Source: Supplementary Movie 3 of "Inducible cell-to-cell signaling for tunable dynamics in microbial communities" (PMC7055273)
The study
The authors build a quorum sensing circuit in Escherichia coli (MG1655) that needs an added plant compound, p-coumaric acid, to make its signalling molecule. In the strain filmed here (iSLC), the circuit also drives a lysis gene. They test how inducer dose and timing affect populations in microfluidic devices.

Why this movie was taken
It tests a change of inducer in time. Cells were first grown without inducer until the traps were full, then given 500 nM p-coumaric acid at time zero. The device has one input and an ordered array of 406 culture regions (traps), each about 100 x 80 x 1.2 µm. Green is taken to be the strain's GFP (sfGFP, driven by the quorum-responsive pLux promoter); the paper uses GFP signal as a proxy for population density, but it can also depend on circuit activity. Single view at 4x; a frame every 6 min, printed clock 0 to 720 min. No scale bar.

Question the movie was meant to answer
How do the bacterial populations in the traps respond over time to the inducer, and how alike are the responses across the device?

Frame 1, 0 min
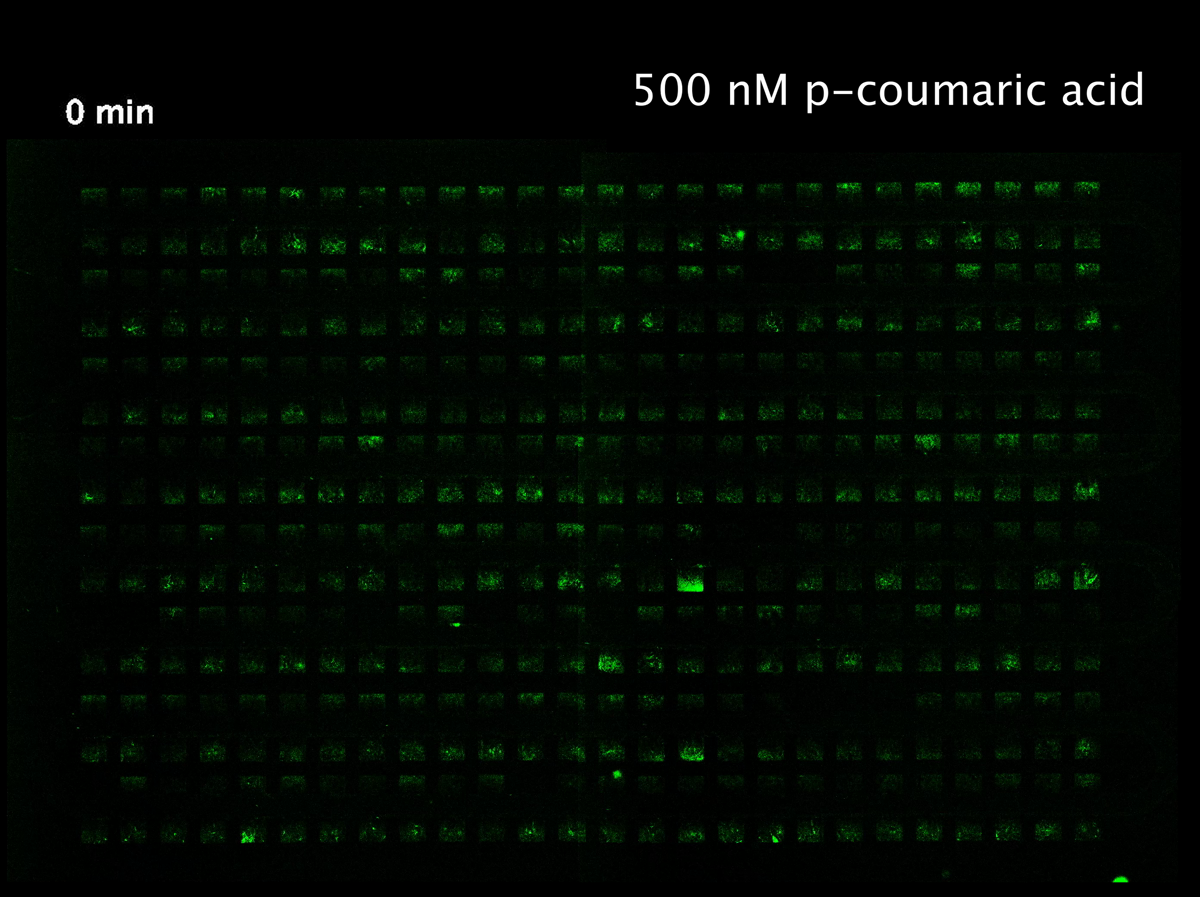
Each trap holds a thin layer of *E. coli*, about one cell deep. In the paper's companion movies traps of this size are closed on three sides and open along one edge to a flow channel, which brings nutrients and inducer and carries away overflow cells and diffusible signal. The iSLC cells should convert p-coumaric acid into a homoserine lactone, probably p-coumaroyl-homoserine lactone, which *E. coli* makes when given a coumarate ligase and the synthase RpaI (PMC4659178). It crosses membranes and activates pLux in neighbouring cells, driving sfGFP and, through the circuit, a lysis gene. The step to 500 nM is described as a kill-switch test: a dose high enough that survivors may not be able to reset and cycle. The movie asks how fast, how completely and how alike the full traps respond.

At time zero the circuit is mostly off. The populations were grown to fill the traps, yet sfGFP is faint and speckled, as in the companion movies without inducer, so it probably reflects basal pLux leak varying from cell to cell rather than sparse cells. sfGFP is about 1.6 times stronger on the side facing the paired row, probably the closed back, perhaps because signal or slow-growing cells are retained there. One trap is already strongly lit along that side, a possible early activator or variant. A few positions are dark; fluorescence alone cannot tell empty traps from silent cells.

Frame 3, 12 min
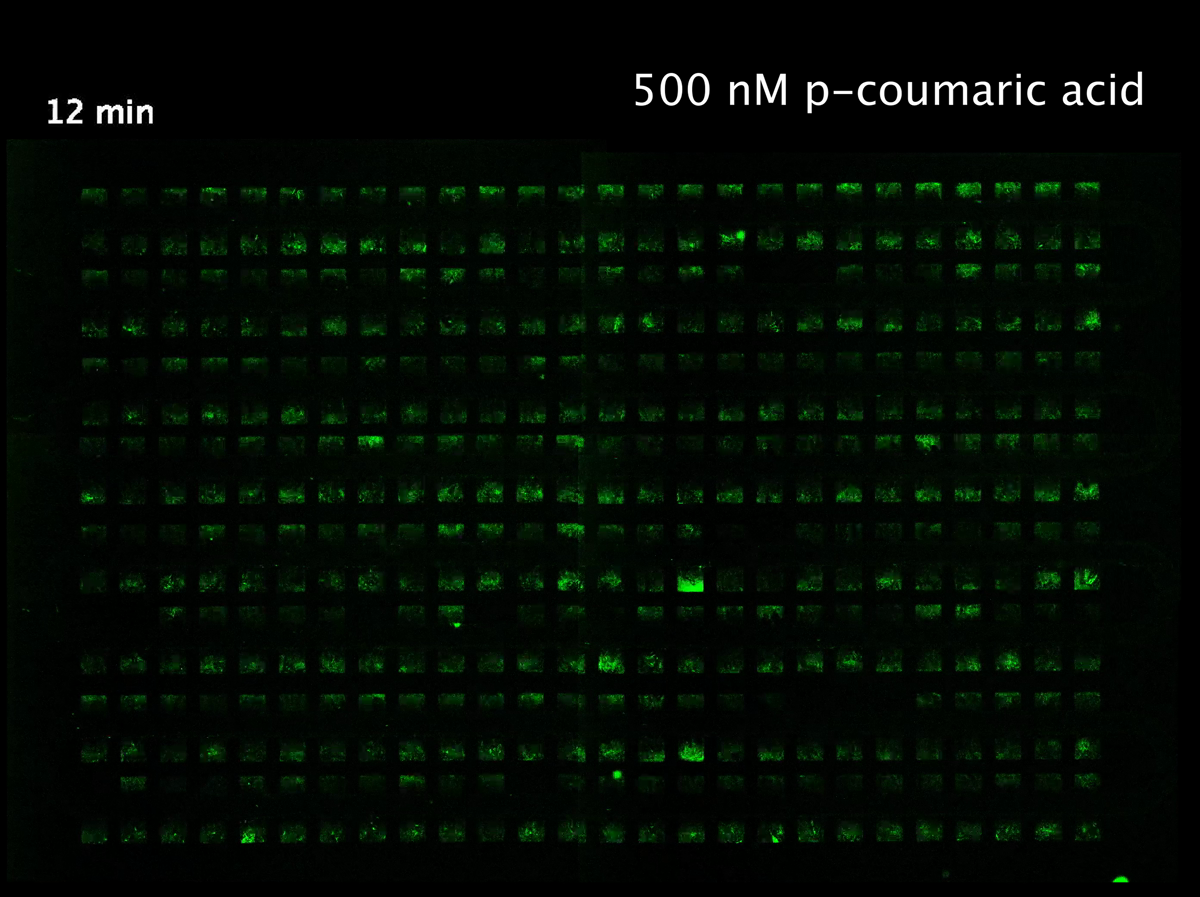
The populations are starting to respond, though no trap has fired. Mean sfGFP per trap rises only about 9% by 6 min, then reaches about 35% above its starting level by 12 min, in nearly every trap and in all parts of the device. Cells between the bright speckles are beginning to express, so the signal looks more continuous within traps.

A short lag would be expected. Inducer has to reach and enter the cells, the circuit's enzymes have to turn it into the homoserine lactone, and this has to accumulate against washout before pLux responds. sfGFP must then be made and fold. Growth alone is a weaker explanation, since the traps were already full.

The closed back and the channel side brighten by the same proportion, so the side facing the paired row keeps its lead. The early bright trap stays lit without collapsing, so high sfGFP there has not yet brought visible lysis. Dark positions remain dark.

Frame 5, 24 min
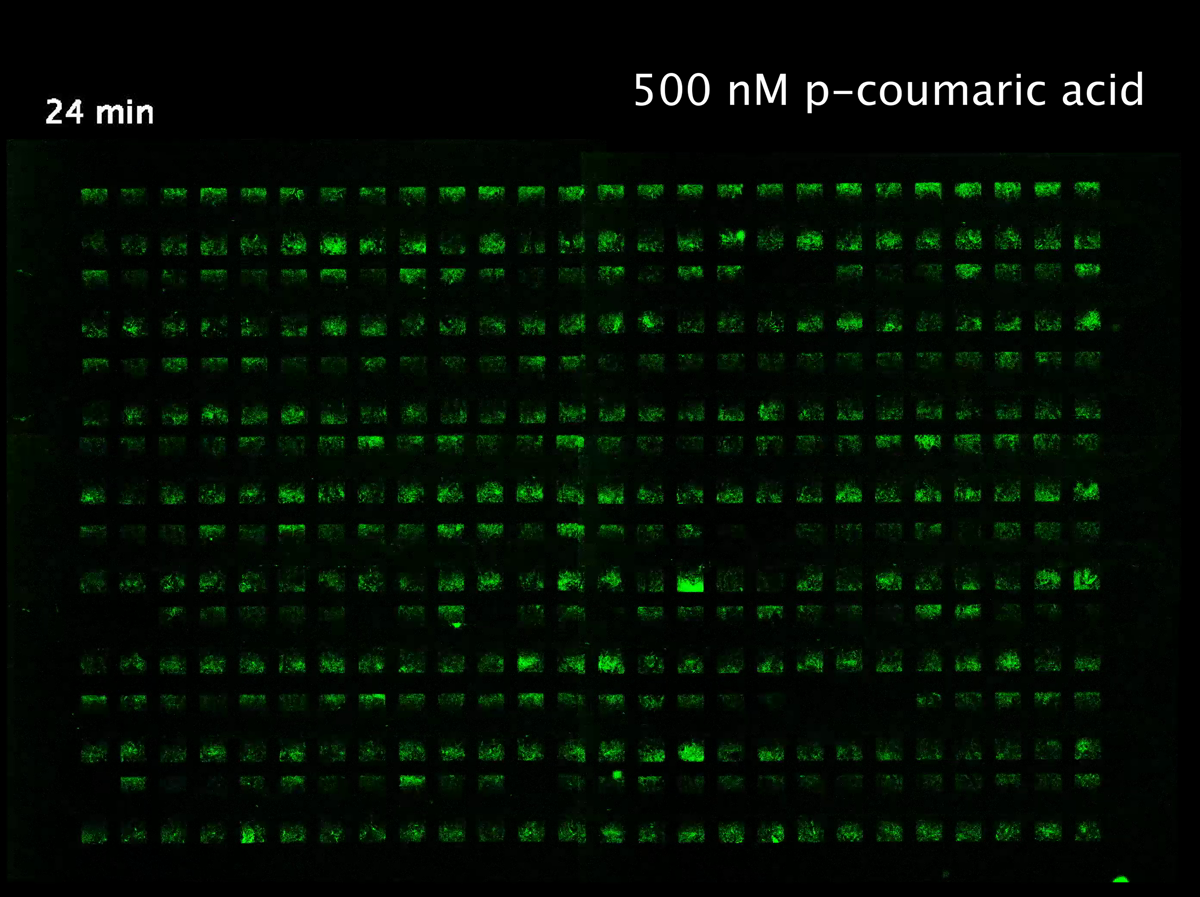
The populations are now switching on pLux across the device. sfGFP gains about 16% by 18 min and a further 26% by 24 min, doubling since time zero, in every row and in essentially every trap. Such a shared onset fits inducer arriving through the common input, followed by each trap's cells building up the homoserine lactone faster than flow removes it. The somewhat steeper second step could mean that signal is passing the responsive part of the pLux curve, or simply that earlier-made sfGFP is maturing; positive feedback is possible but not shown.

Within traps, cells between the bright speckles have filled in, most strongly on the side facing the paired row, so more of each population is expressing. Timing looks more alike than strength: traps that led at 12 min mostly still lead. No trap loses its signal, including the early bright one, so lysis is not yet visible, and the dark positions stay dark.

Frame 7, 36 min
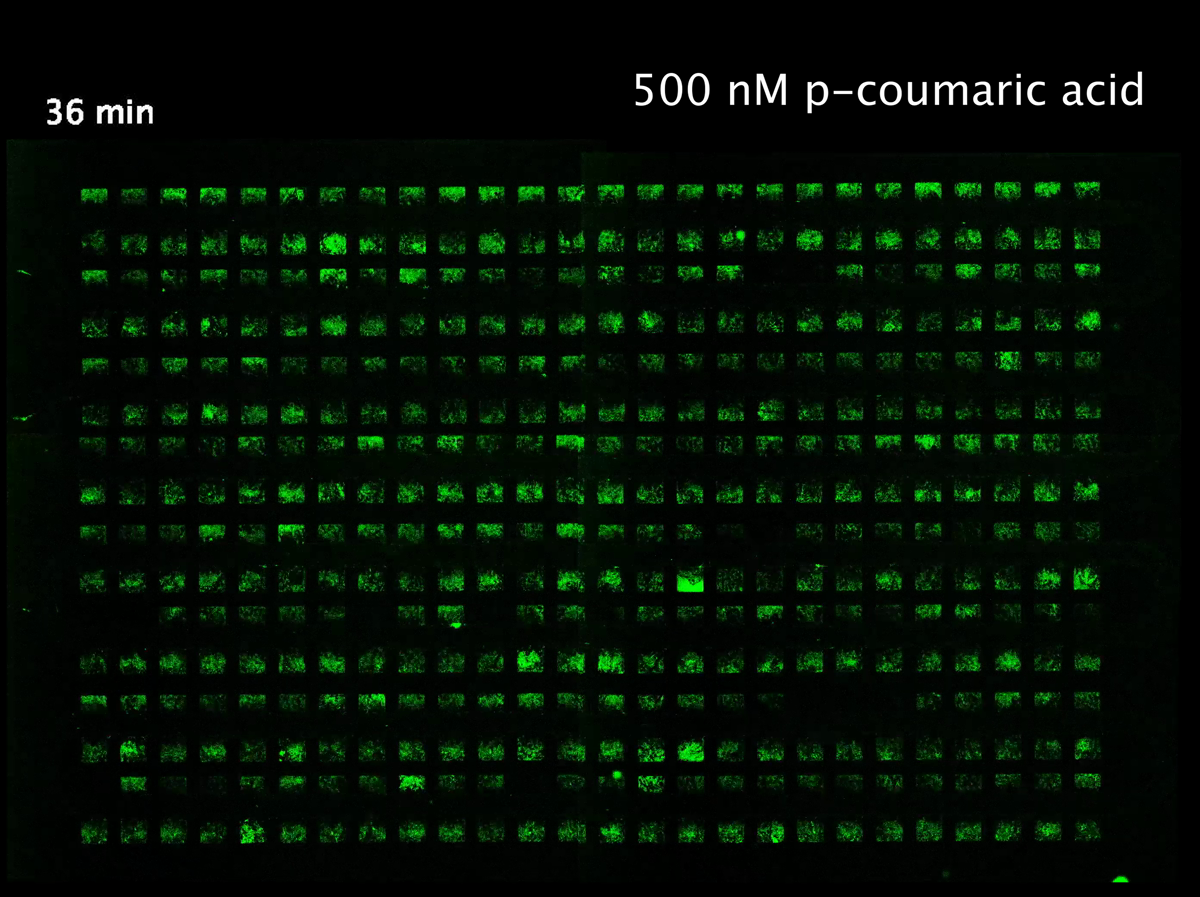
The populations keep raising sfGFP at a steady pace, by about 10% to 30 min and another 12% to 36 min in about nine traps out of ten, and the response is now spreading within traps. Over the last 6 min the half away from the paired row, probably nearest the channel, gains about 19% while the other half gains 6%. Accumulating homoserine lactone diffusing through the layer would recruit these cells; they may also respond strongly because they are best supplied with inducer and nutrients.

Bright cells or small clusters stand out against darker gaps, and at least one trap has a dim interior ringed by expressing cells. Unequal pLux expression from cell to cell explains this most simply. Scattered early lysis could contribute, but individual bursting is not resolved here, and total signal is still climbing.

No trap has emptied, and the early bright one stays lit.

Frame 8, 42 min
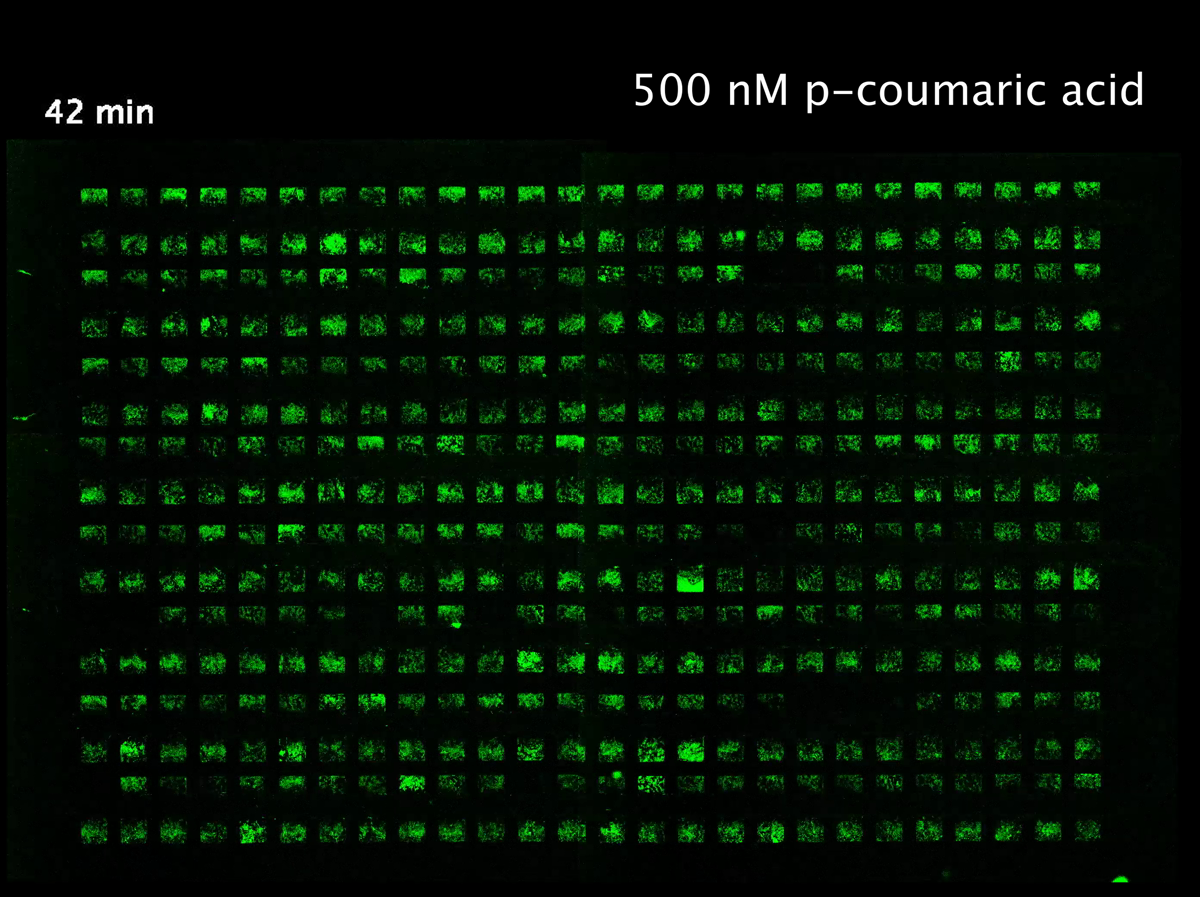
The populations continue to induce, and the cells nearest the channel are catching up with those at the back. sfGFP rises about 16% in these 6 min in 97% of traps, and about 24% in the half away from the paired row against 11% in the other half. A larger share of each layer is therefore expressing.

Within this rise the signal breaks into brighter clusters separated by darker gaps, in traps far apart, and one of the stronger traps in the upper part of the device shows a dim interior bordered by expressing cells. Cells that differ in basal expression, growth rate or signal exposure would brighten at different speeds and give this pattern. Early lysis in patches is possible, since cells should also differ in how much lysis protein they have made and tolerate, but no net loss is visible and single bursts are not resolved. No trap has collapsed, and the early bright one stays lit.

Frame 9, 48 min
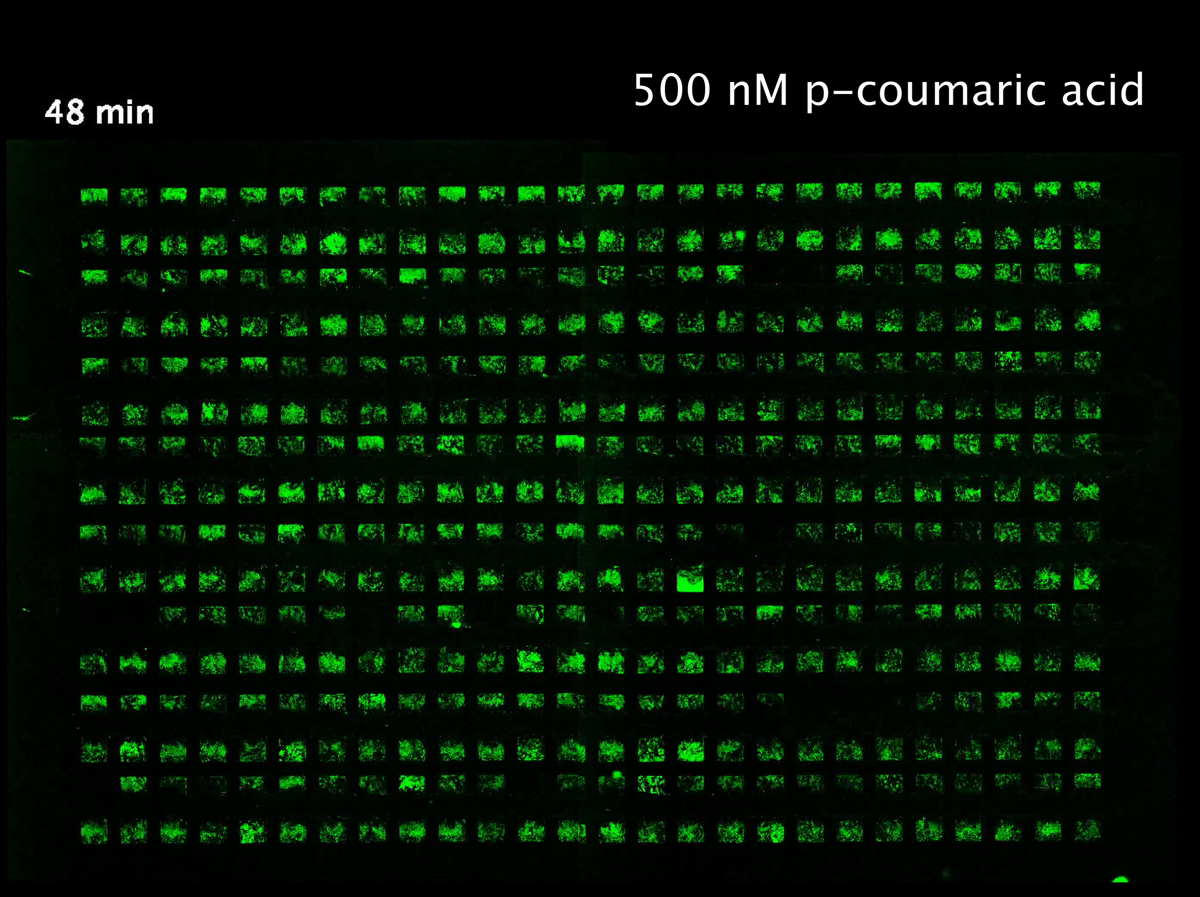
The populations are still gaining sfGFP, so pLux-driven expression continues to outpace any loss of cells. The rise is about 15% in these 6 min and occurs in 98% of traps, bringing mean sfGFP to a little over three times its starting level. In several traps, expressing cells now form broader, more continuous patches, including some away from the side facing the paired row. This fits homoserine lactone still accumulating and recruiting more of each population, along with maturation of sfGFP made earlier.

The dark gaps do not grow consistently. The upper trap with a dim interior at 42 min has partly filled in with speckled signal, whereas a trap lower down keeps its dim centre. Uneven expression therefore explains the gaps better than lasting local lysis, although scattered bursting remains possible. No trap has collapsed, and the early bright one stays lit, so high expression has still not produced coordinated lysis.

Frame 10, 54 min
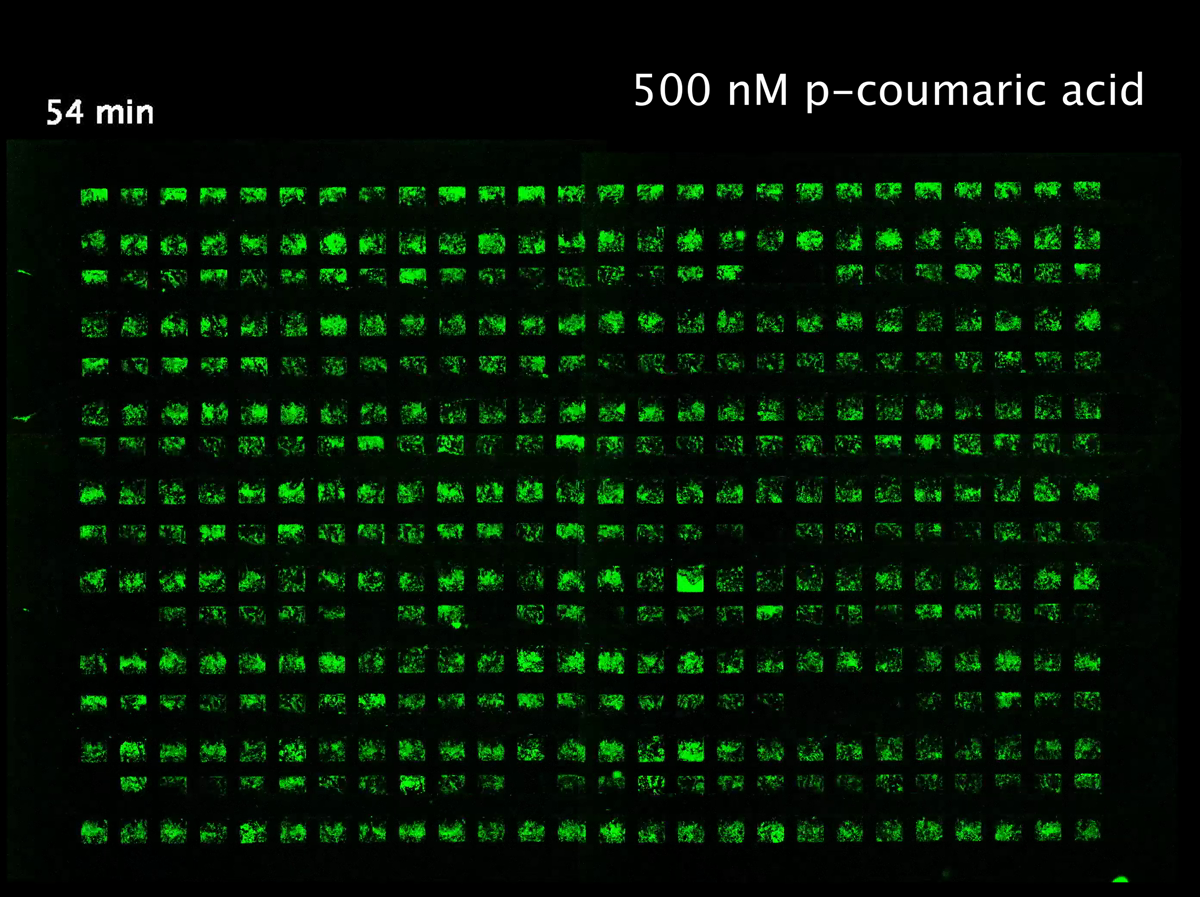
The populations are still climbing. sfGFP rises about 11% over these 6 min in 95% of traps, only slightly slower than before, so pLux-driven synthesis still exceeds dilution by division, overflow into the channel and any lysis. The layers are now almost evenly induced: the half facing the paired row is only about 1.2 times as bright as the other half, against 1.6 times at the start.

Within traps, most bright clusters and dark gaps keep their place, with some gaps sharper and others filling in. Differences in expression between neighbouring cells would explain this as well as scattered bursting would. The lower trap with the dim centre remains sparse there, but its gap does not spread as a travelling lysis front would. Strong and weak traps largely keep their ranking, the early bright trap stays lit, and no population has collapsed.

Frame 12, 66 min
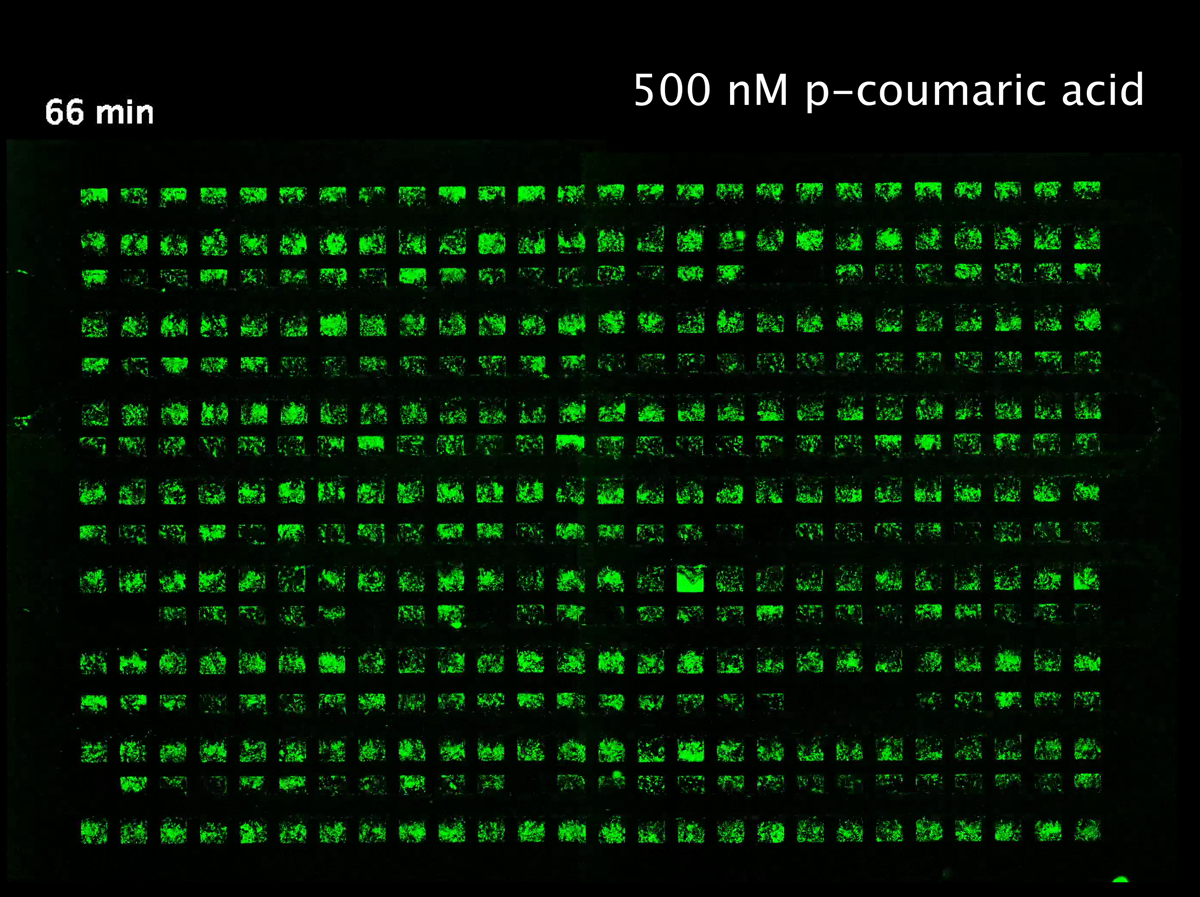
The populations reach the top of the response, and the first net loss appears. Mean sfGFP is now about 3.9 times its starting level, but gains only about 1% in the last 6 min, and barely more than half the traps still rise. Since 54 min the upper rows of each pair have gained about 15%, the lower rows only about 2%, and several weak lower-row traps look sparser. From 60 to 66 min the half of each trap nearest the channel slips by about 3% while the half facing the paired row gains 5%. Cells near the channel are therefore probably being lost first, by lysis, outflow or both; no individual burst is resolved.

Faint sfGFP specks multiply along the channel edges at the same time, roughly fourfold between 54 and 66 min, and trace a turn at the device edge. Shed cells or sfGFP-bearing debris from burst cells would explain them. Two strands at channel turns on another edge have been brightening since the early rise, so some cells living in the channels were induced too.

The early bright trap stays strongly lit, with a dark, slanting gap across its channel side.

